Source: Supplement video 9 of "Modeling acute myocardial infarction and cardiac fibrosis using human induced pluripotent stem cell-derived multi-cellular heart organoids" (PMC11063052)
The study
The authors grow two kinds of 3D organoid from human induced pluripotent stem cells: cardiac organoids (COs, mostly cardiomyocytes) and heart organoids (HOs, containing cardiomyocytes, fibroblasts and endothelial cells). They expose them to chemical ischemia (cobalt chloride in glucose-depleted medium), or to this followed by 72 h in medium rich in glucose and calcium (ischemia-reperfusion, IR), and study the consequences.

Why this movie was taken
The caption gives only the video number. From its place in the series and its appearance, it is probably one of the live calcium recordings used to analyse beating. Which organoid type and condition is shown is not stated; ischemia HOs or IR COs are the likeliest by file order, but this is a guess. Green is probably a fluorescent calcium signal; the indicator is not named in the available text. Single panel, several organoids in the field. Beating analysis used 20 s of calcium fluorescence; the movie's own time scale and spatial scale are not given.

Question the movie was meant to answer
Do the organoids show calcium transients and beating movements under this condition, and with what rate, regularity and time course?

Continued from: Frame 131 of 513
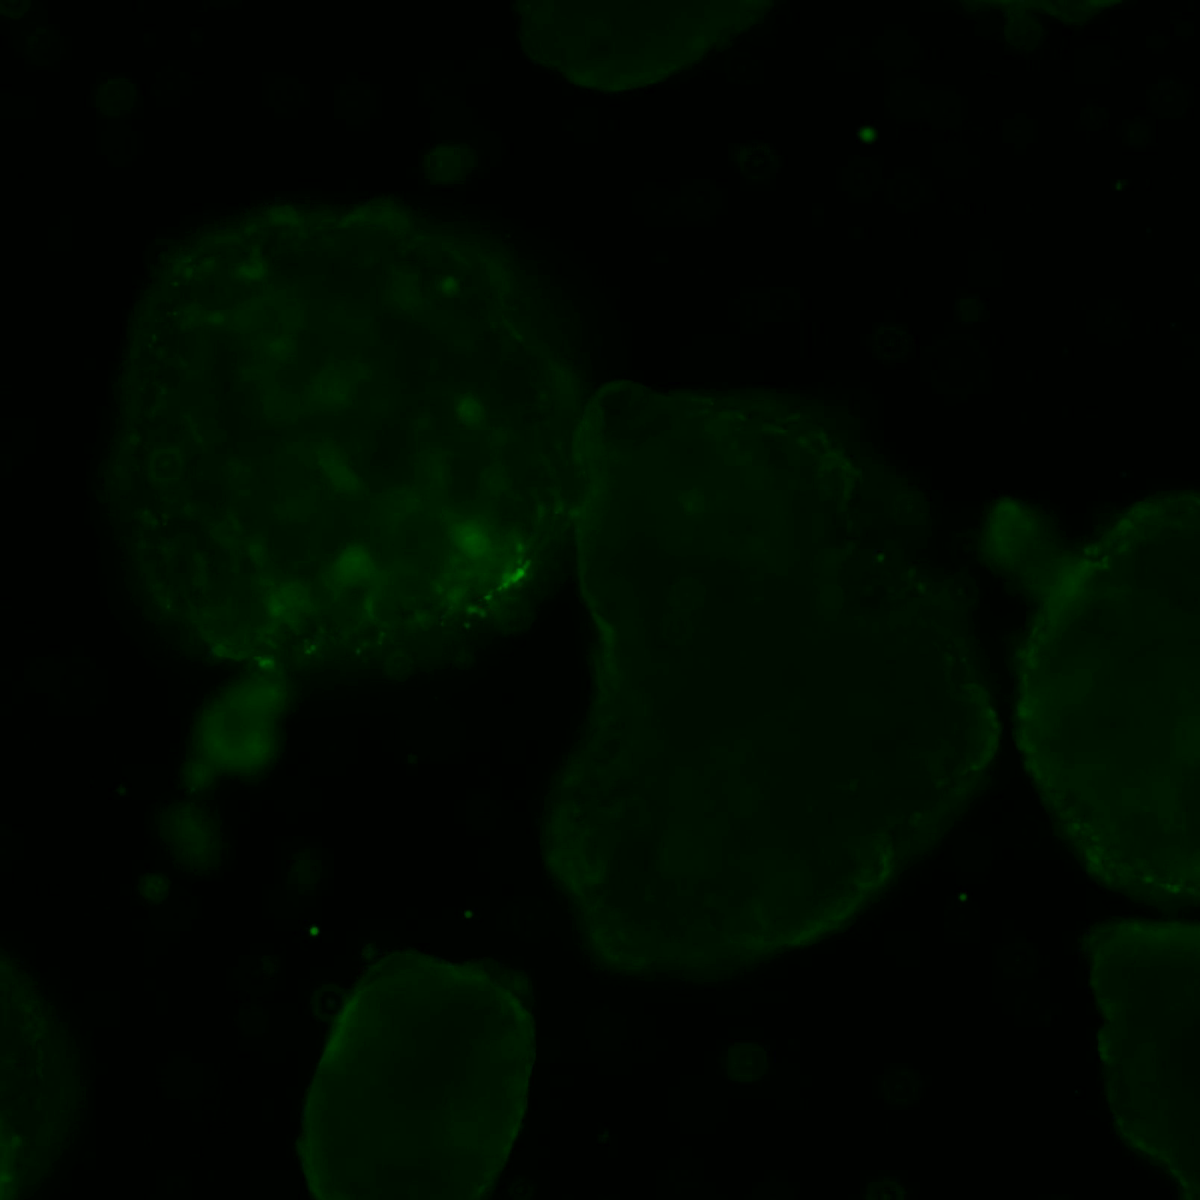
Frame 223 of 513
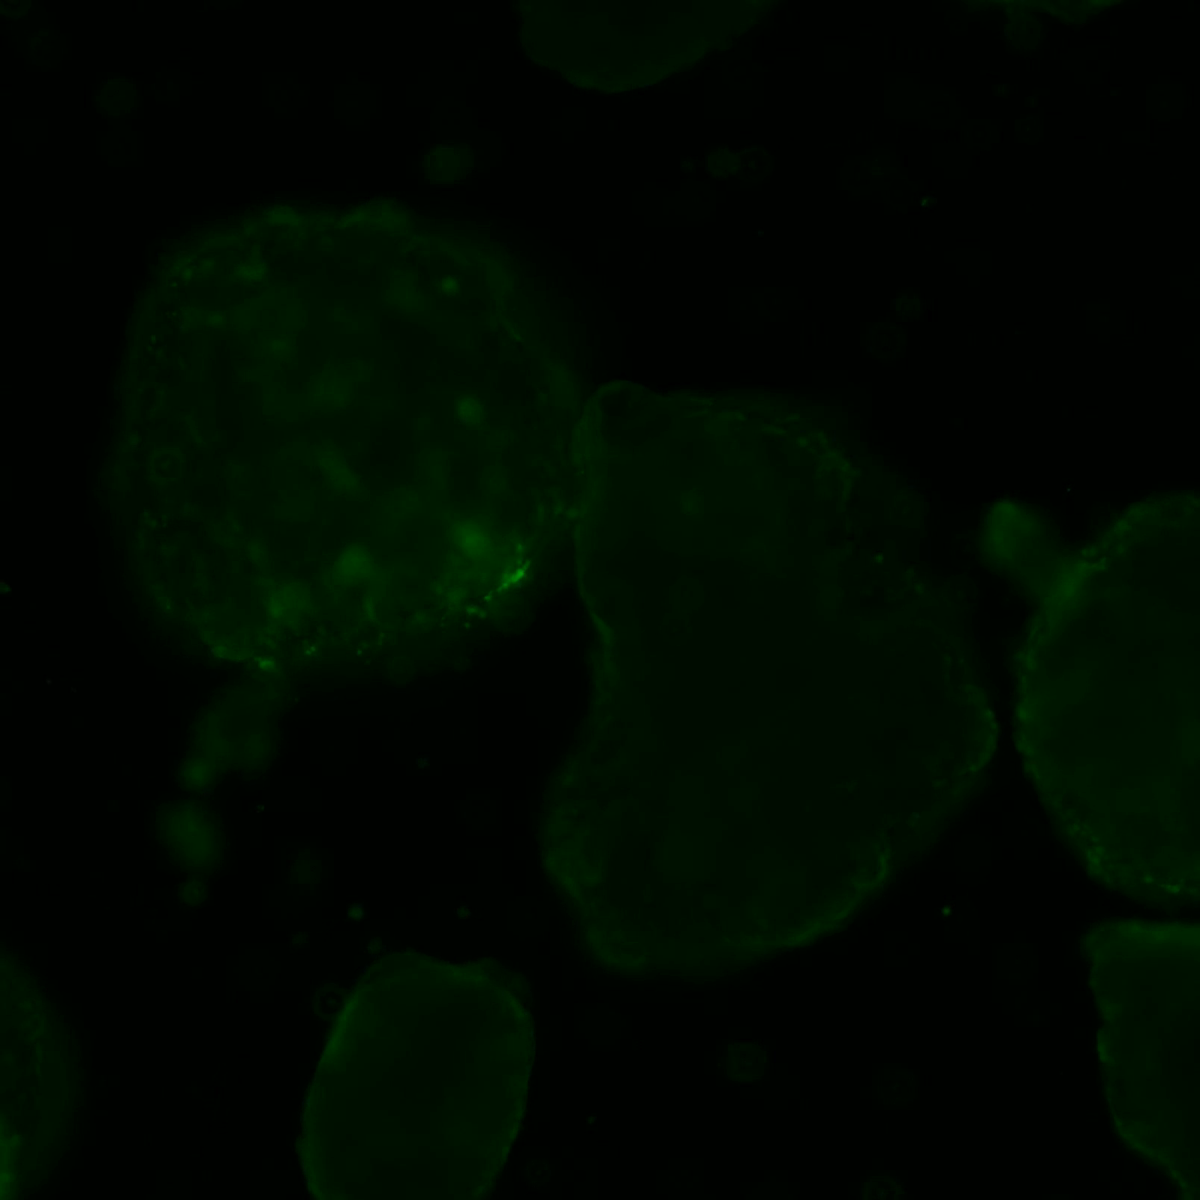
The beating organoids keep cycling calcium after several more beats, so excitation and reuptake are holding up. The small oval organoid fires twice, about 46 frames apart, each time rising within a few frames and needing about 20 to return close to baseline. The bilobed organoid's lower lobe beats three times in the same span, at uneven intervals of about 26 and 34 frames, and is firing again by the end. It fires just before the oval's first beat and about 11 frames after its second, so neither leads the other. SERCA and the exchanger are still working, with no obvious build-up of diastolic calcium.

The rounded organoid remains fast, with transients through its whole body every 11 to 21 frames or so, while its bright cells stay bright between them. The clump's upper piece fires once near the lobe's beat, yet its lowest piece fires about twice as often, again favouring separate pacemakers. The small clump beside the right-hand organoid is slower still.

The right-hand organoid contracts twice more with its calcium rises, and by the same extent as before, so its myofilaments still respond. Other outlines barely move. Most of the bilobed organoid's upper lobe stays quiet.

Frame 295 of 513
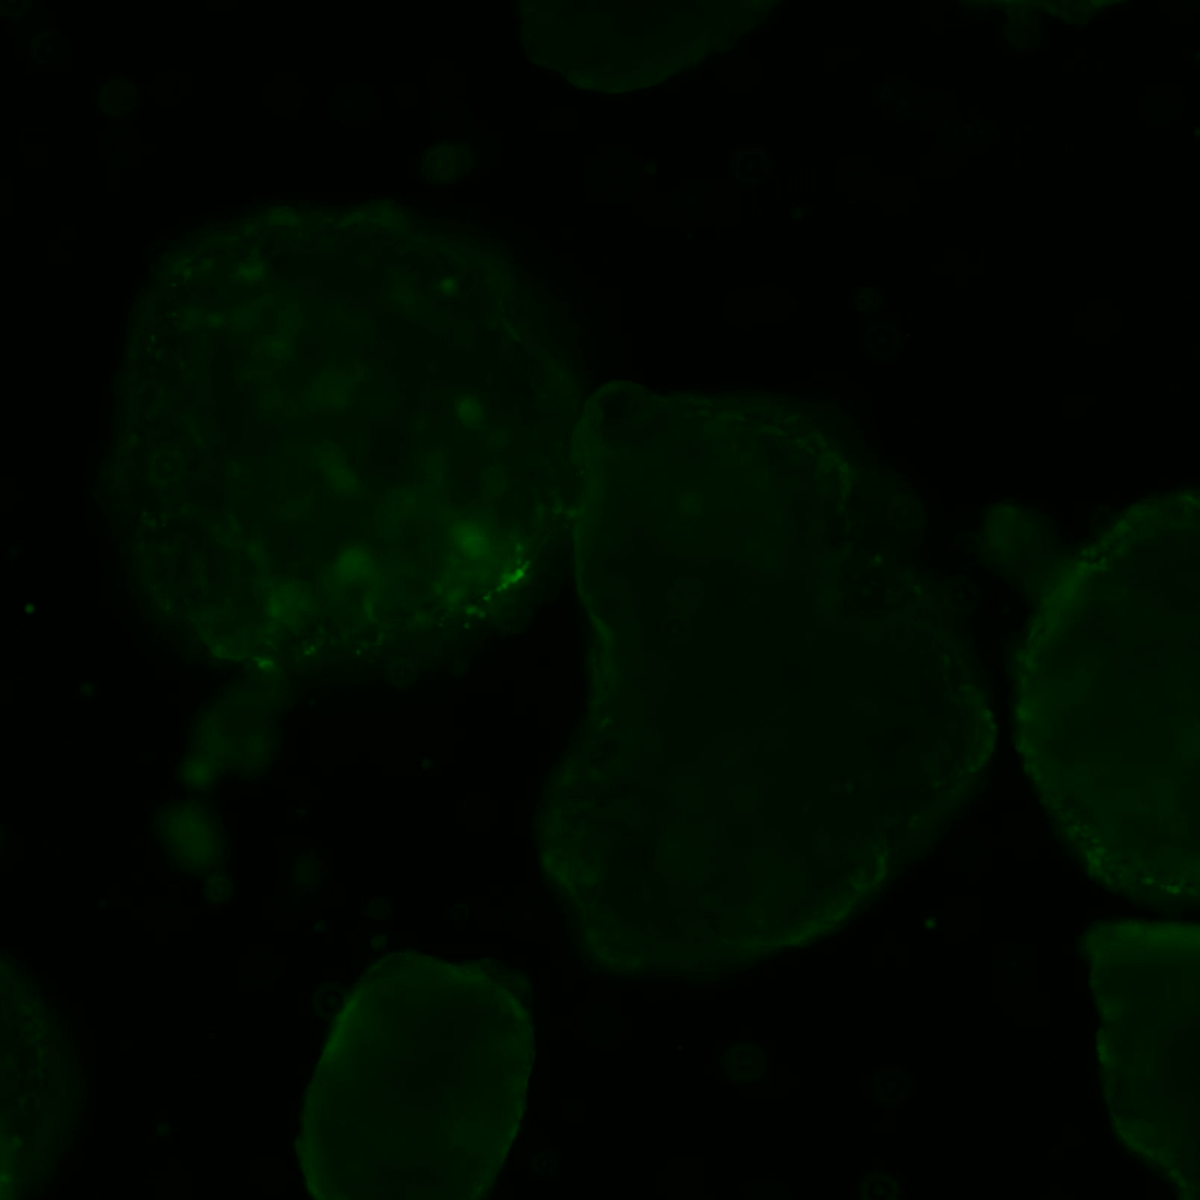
The beating tissues are still cycling calcium, and their relative timing keeps changing, which argues for independent pacemakers. The bilobed organoid's lower lobe fires at about 25-frame intervals, somewhat faster than its first beats. The small oval organoid beats twice, 42 frames apart: once while the lobe is clearing, and once together with a lobe beat. It remains bright after the lobe has cleared and fades more slowly. Their order is therefore a passing phase relation between unequal rhythms, not conduction.

The clump's upper piece fires between lobe beats, on its own schedule of about 35 frames, while the lowest piece fires roughly every 19. The rounded organoid fires four times, about every 13 to 18 frames, across its whole body. Each tissue still recovers, suggesting that SERCA and exchanger clearance remain adequate.

The right-hand organoid contracts twice more, its margins moving in with each calcium rise and back out afterwards. The small patch in the bilobed organoid's upper lobe again brightens faintly with the lower lobe, while the rest of that lobe keeps its resting signal.

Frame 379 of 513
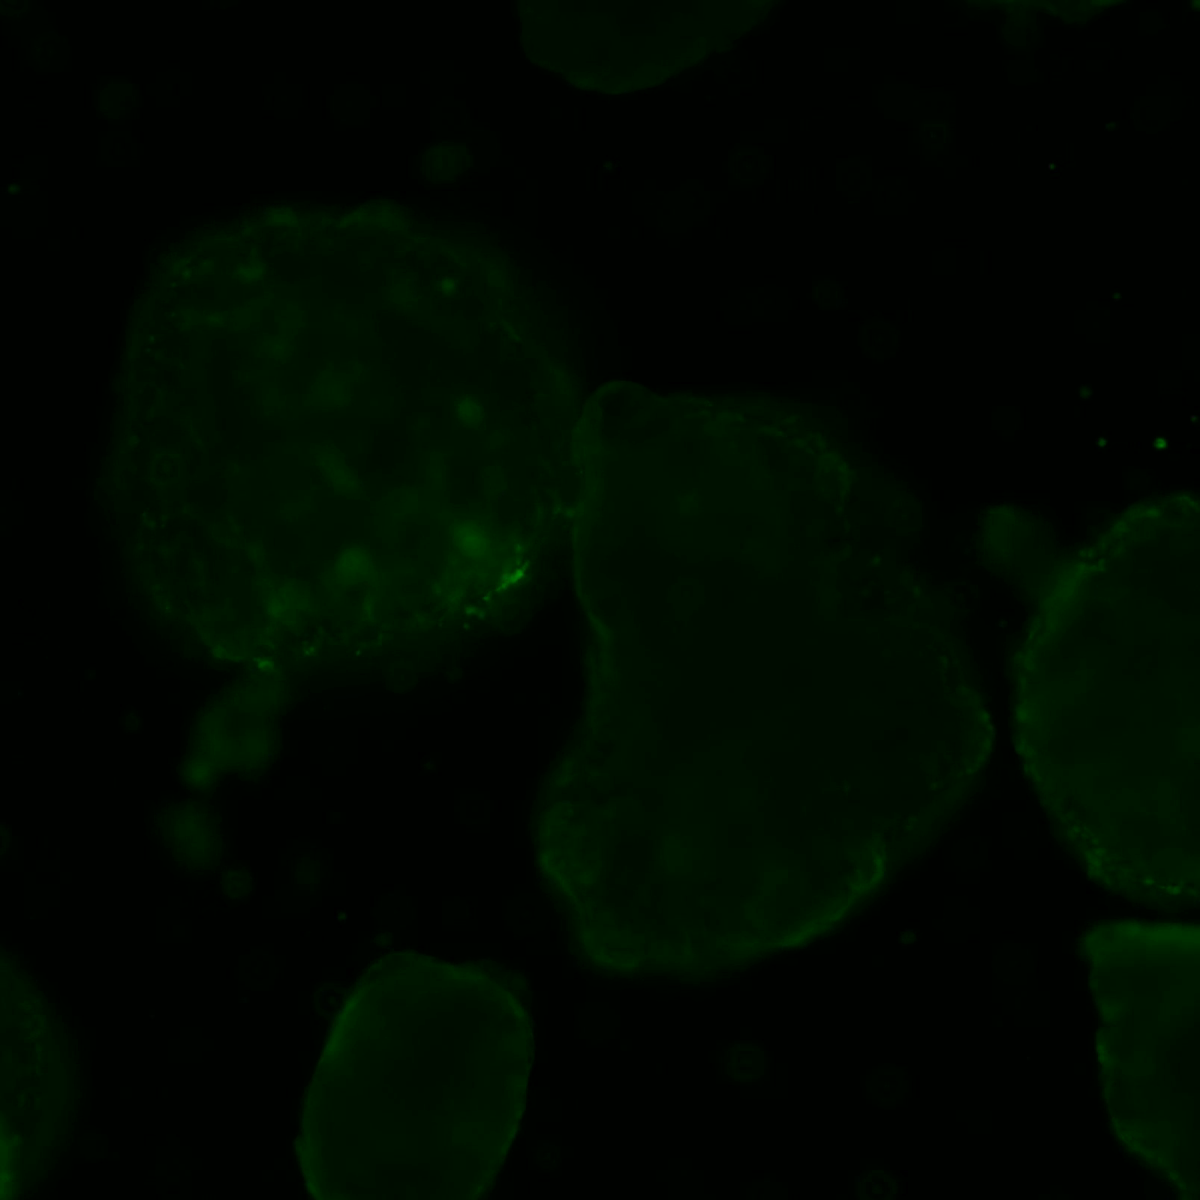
The independent rhythms continue to drift apart while each tissue keeps recycling its calcium. The bilobed organoid's lower lobe fires four times, but at uneven intervals of roughly 29, 20 and 27 frames, so its pacemaker is irregular even though every beat recovers. The small oval organoid fires only twice, about 41 frames apart. It rests through the lobe's third beat here and fires about 11 frames later, having earlier fired together with the lobe, as expected for a much slower pacemaker.

The clump's upper piece is steadier, with beats 34 frames apart. It fires after one lobe beat, before another and together with the last, further evidence against conduction between them. The rounded organoid is fast, firing about every 15 frames.

The lobe falls to a quarter of its rise within about 11 to 14 frames, whereas the oval takes up to 20. Lower SERCA or exchanger activity, or a longer action potential, could explain this difference.

The right-hand organoid contracts again with each calcium rise, so force generation persists there. Most of the upper lobe stays quiet, apart from its small patch that follows the lower lobe.

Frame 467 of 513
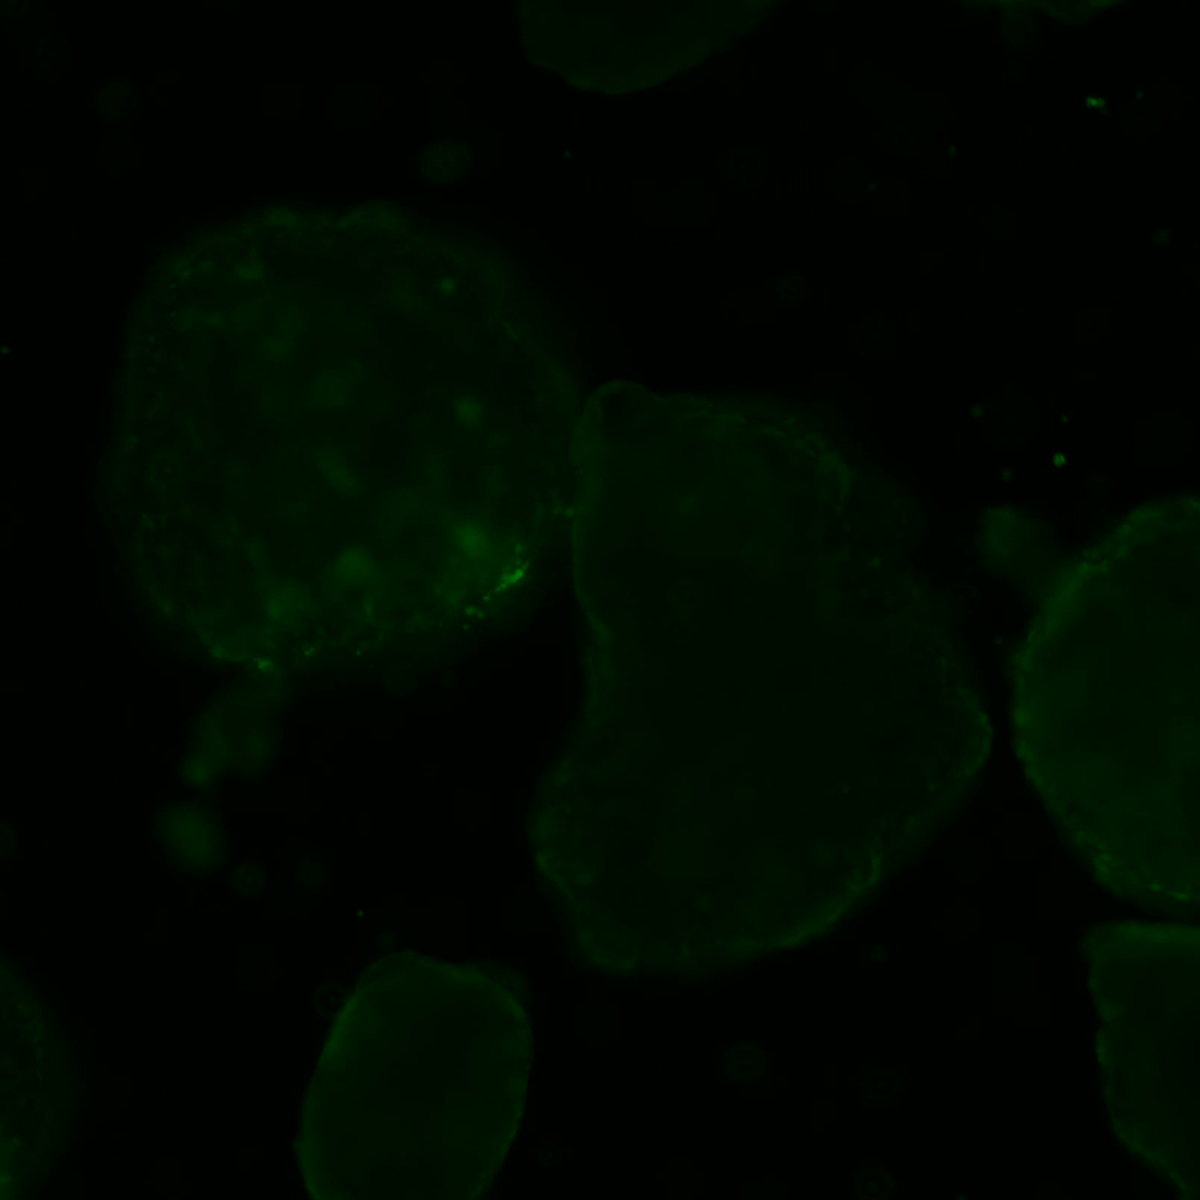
The tissues keep firing on separate pacemakers, and many beats later their calcium handling shows no obvious failure. The bilobed organoid's lower lobe fires three times, about 25 frames apart. Its last two beats look modest, but the recording repeats single images for up to ten frames here, so their peaks were probably missed rather than weakened. The small oval organoid fires twice, about 36 to 44 frames apart, and then fades through the rest of the interval. Its slower rate explains their drifting phase.

The clump's upper piece is bright alongside the oval, the small clump beside the right-hand organoid brightens about a dozen frames later, and the lowest piece rises last. The two pieces beneath the rounded organoid thus remain uncoupled. The rounded organoid itself still fires repeatedly across its whole body, with bright cells that stay bright between beats.

The right-hand organoid contracts with its calcium rises, as before. The lower lobe's outer margin has meanwhile crept outward steadily across beats, which is slow drift rather than relaxation after a twitch. Most of the upper lobe remains quiet.

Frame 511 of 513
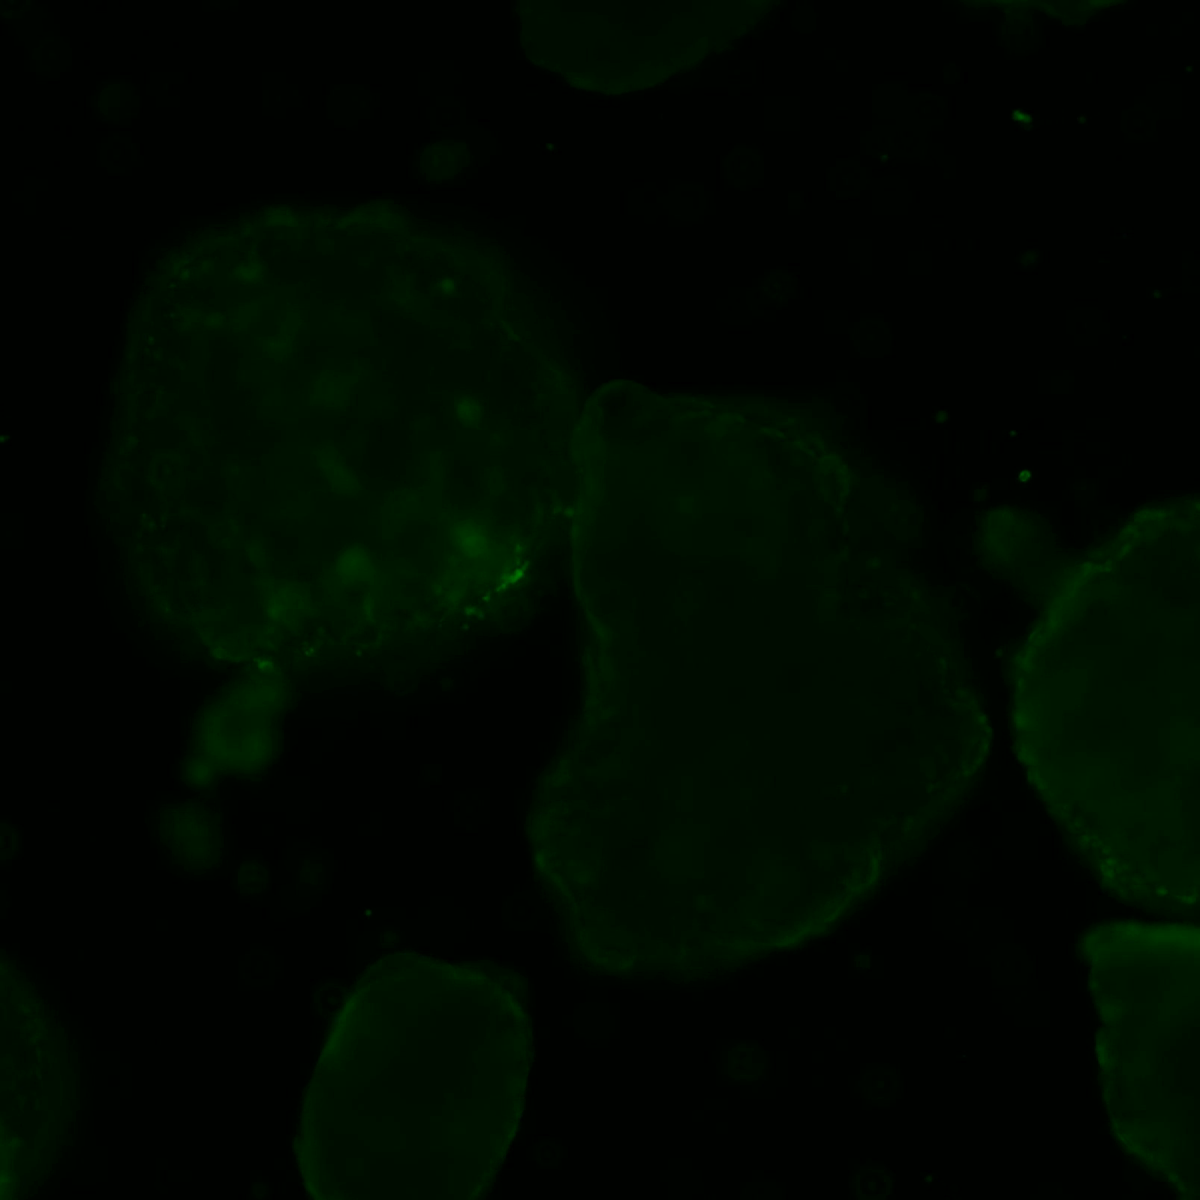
The beating tissues are still cycling calcium on separate schedules as the recording ends. The bilobed organoid's lower lobe fires two clear beats only about 18 frames apart, its shortest interval, and the second is nearly as strong as the first, so its stores had largely refilled. The small oval organoid fires once between them, about 11 frames after the first, then declines to rest. The clump's upper piece fires with the lobe's first beat and again about 34 frames later. By then the cut-off organoid at lower right is starting another beat while the lobe is dim, so no shared excitation paces them.

The rounded organoid fires three more times, 14 and then 18 frames apart, through its whole body. Its resting signal is about a tenth lower than at the start, so it shows no calcium build-up; bleaching probably explains the fall. The right-hand organoid is contracting again in the last frames, with its margins drawn in about as far as in its first beat.

Overall, individual tissues retain excitation and calcium reuptake, and contraction is plain in one of them. Most of the bilobed organoid's upper lobe stays quiet. Without an untreated comparison, that silence cannot be assigned to ischemia.

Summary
In each beating tissue, excitation triggers calcium release from the sarcoplasmic reticulum, then SERCA and the sodium-calcium exchanger clear it. Every separate organoid and clump that was traced does this throughout the recording, each at its own rate. The rounded organoid is fastest, with about 32 whole-body transients roughly 16 frames apart. The lowest clump piece follows at about 19 frames, then the lower lobe at 26, the cut-off organoid at lower right at 27, the clump's upper piece at 35, the right-hand organoid at 40, the small oval organoid at 43 (12 beats) and the small clump beside the right-hand organoid at 47. Their changing order reflects independent pacemakers. Calcium falls after each beat with no build-up between beats. The right-hand organoid visibly contracts and relaxes with every calcium rise. Most of the bilobed organoid's upper lobe stays quiet. Its lower end slowly shifts toward the clump, which is probably passive.

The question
Largely answered for this field. Calcium transients are clear, with a rapid rise and slower fall. Assuming a 20 s clip (a guess), rates run from about 33 per minute in the slowest clump and 36 in the oval to about 59 in the lower lobe and 95 in the rounded organoid. The clump's upper piece and the lower-right organoid are fairly regular; the lower lobe (about 18 to 34 frames between beats) and the rounded organoid (about 10 to 24) are irregular. Beating movement is real: the right-hand organoid's upper and lower margins draw in with each transient, by a few percent of its visible height, to the end. Elsewhere movement is small. The file repeats each image for two or three frames and sometimes up to ten, so single onsets and peaks are approximate. The movie cannot show what ischemia or reperfusion changed, because the condition is unstated and no matched control is present.

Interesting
First, each lower-lobe beat is accompanied by a faint rise in one small patch of the upper lobe, while the rest of that lobe stays flat. The patch could be an island of muscle still electrically connected, or out-of-focus tissue; the flat part could be non-muscle, uncoupled or dead. I am confident of the pattern, unsure of its cause. Pacing each lobe during voltage imaging, then staining for connexin 43 and troponin T, would separate these.

Second, the rounded organoid and lower lobe beat unevenly, although each fires as a unit. This could reflect unstable or competing pacemakers. In other work, the hypoxia mimetic cobalt chloride made more human iPSC-cardiomyocytes beat irregularly or show delayed afterdepolarisations (PMC10226982), but nothing here ties the irregularity to treatment. The oval's seemingly brief beat near frame 275 and weak one near 435 fall on repeated images, so they are not evidence of poor store refilling. Longer, faster recordings beside untreated organoids would test rhythm.

Third, the rounded organoid keeps beating despite persistent bright cells and puncta. These may be overloaded, dying or dye-trapping cells within working muscle; I am unsure which. A ratiometric indicator and a death dye would help.

